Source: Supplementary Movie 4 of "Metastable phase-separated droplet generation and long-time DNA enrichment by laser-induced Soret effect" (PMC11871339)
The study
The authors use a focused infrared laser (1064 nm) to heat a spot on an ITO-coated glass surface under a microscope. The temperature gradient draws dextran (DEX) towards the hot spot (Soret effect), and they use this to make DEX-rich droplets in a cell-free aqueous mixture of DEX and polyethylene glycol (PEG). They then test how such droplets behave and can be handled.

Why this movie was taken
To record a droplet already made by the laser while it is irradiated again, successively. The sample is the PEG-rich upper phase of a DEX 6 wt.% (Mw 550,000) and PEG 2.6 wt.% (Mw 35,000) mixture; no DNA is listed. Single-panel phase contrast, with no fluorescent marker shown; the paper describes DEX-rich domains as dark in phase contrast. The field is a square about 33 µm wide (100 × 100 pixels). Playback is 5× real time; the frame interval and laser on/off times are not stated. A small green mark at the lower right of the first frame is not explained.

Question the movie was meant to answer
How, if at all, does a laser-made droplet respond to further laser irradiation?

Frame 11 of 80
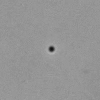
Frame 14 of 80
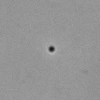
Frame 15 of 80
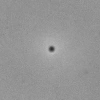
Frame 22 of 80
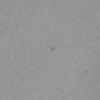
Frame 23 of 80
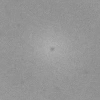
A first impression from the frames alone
A laser-made droplet is dispersed by renewed heating, paling across its width before it shrinks. Seen: the droplet is stable through frame 14. When the bright zone appears it turns paler at nearly constant width (15–16), then becomes a small faint smudge (19–21). It is still only a weak remnant of about 1 µm once the zone has largely cleared (22). Established: temperature can shift polymer miscibility, and heat spreads over micrometres far faster than 550 kDa dextran diffuses. Inference: paling before shrinking suggests that dextran density falls throughout the droplet, as if the compositions of the two phases converge, and is not simply eroded at a sharp interface. The surprise is that heating, the stimulus said to make such droplets, removes one here. Thermal loss of contrast explains part of the paling but not the weak cool remnant.

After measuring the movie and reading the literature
Reheating fades, then erases, a laser-made droplet
When the heating laser is switched back on, one tiny dextran droplet fades at nearly constant apparent width, shrinks to a weak speck and is gone; the authors already report the disappearance, and the constant width may be an optical effect because hot droplets also look blurred in two other movies.

What could not be tested comes first: there is no dextran marker, z-stack, stated laser timing or measured blur, so the way the droplet dissolves is unresolved, and everything rests on one droplet.

That droplet, about 1.35 µm across at half maximum, is steady for 13 frames. When the bright heated zone appears it fades: peak contrast falls from about 185 to 68 by frame 18 while fitted width goes only from 2.11 to 1.98 px. It narrows to 1.58 px at frame 19 and has no core by frame 24. At frame 22, with the zone nearly cleared, 11% of its dark sum remains; at frames 70-80, essentially none. A fixed speck keeps its contrast, so this is not defocus or display scaling. The observation is confirmed.

The first reader inferred falling dextran density throughout. Noise-matched simulations favour dilution at frame 18 over shrinkage at fixed density. Against this, heated droplets look blurred anyway. In Movie 3 a larger laser-made droplet broadens from 14.3 to 17.6 px and its edge slope halves under the laser, then recovers; in Movie 5 the fitted width rises at laser-on in three of five pulses by 0.75 px or more, satellites contributing. Such blur could hide true shrinkage. The droplet is also near the resolution limit, and thinning in height looks the same as dilution. I therefore lowered this reading to 0.2.

A bulk miscibility shift is the weakest part. The authors heated the bulk without phase separation and heated a laser-made droplet that survived, though by eye it was smaller on recooling. That points to the local gradient or perturbation, an inference not tested here. Movie 1 shows the bright zone before any dark domain, which fits mixing outrunning Soret refilling in short pulses.

Permanent removal occurs in 1 of 3 re-irradiation movies. The authors report it, call it abrupt disappearance by short irradiation, explain it as a perturbation returning a metastable droplet to the homogeneous state, and contrast it with Movie 5. They also show slow dextran loss during ageing. Movie 5's droplet does lose 57% of its core dark sum after the first pulse, but only 13-18% after pulses 3 to 5, and it regrows, so the authors' statement that it is retained broadly stands.

The nearest outside paper opened, infrared heating of enzyme condensates in cells, describes reversible thermal dissolution, a different mechanism. What is left as new is only a frame-by-frame contrast and width curve from one droplet. Verdict: a real event, already in the source paper.

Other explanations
1. Thermal contrast loss only: rejected as whole cause (weak at f22, absent f70-80), about 0.03; as contributor likely. Movie 5 contrast rises 20 to 68-78 within a few frames of switch-off, though recondensation may add. 
2. Bulk miscibility shift: against it, Supplementary Notes 2 and 3, Figs 8 and 9. By eye the recooled droplet in Fig. 9 is smaller than at the start, so some heat-assisted loss is not excluded. About 0.1. 
3. Edge retreat at constant density masked by thermal blur: simulations without blur disfavour it, but Movies 3 and 5 show hot images broadening, which could hide shrinkage. About 0.4 as the main mode. 
4. Lifting, defocus or spreading with volume kept: speck contrast unchanged, no expanding ring, dark sum within about 4 µm falls to 11%. About 0.05. Thinning in height with volume loss cannot be separated from dilution. 
5. Carried out of view: no translated dark body in frames 13-28. About 0.02.

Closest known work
PMC11871339 (source, opened): nearest; same movie, event and general cause. Left as new: only the contrast-versus-width time course. 
PMC13716000 (opened, passages): infrared heating reversibly dissolves PFKL condensates in cells; thermal UCST-like miscibility, condensates re-form; differs from loss in a polymer mix that survives uniform heating. 
PMC4390863 (not opened; abstract): tweezers fuse DEX-rich droplets; no dissolution. 
PMC10383034 (not opened; abstract): laser-driven droplet formation and transport by Marangoni flow. 
Walton and Wynne: cited in the supplement, not read.

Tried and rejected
Claim that Movie 5's spontaneous droplet is 'dismantled' by each pulse: narrowed. Core dark sum just after switch-off was 43% of the value before for pulse 1, but 85%, 87% and 82% for pulses 3, 4 and 5, and the core rose across short pulse 2 (1066 to 1606); it then regrew above the start, 4250 against 2346. So strong loss in 1 of 5 pulses. 
First speck position was wrong, redone. Whole-field fits hit bounds once the core was gone (f24-41), not used. Movie 5 has 64 repeated frames, so its frame counts are not compared as times. Seven searches gave no closer case.

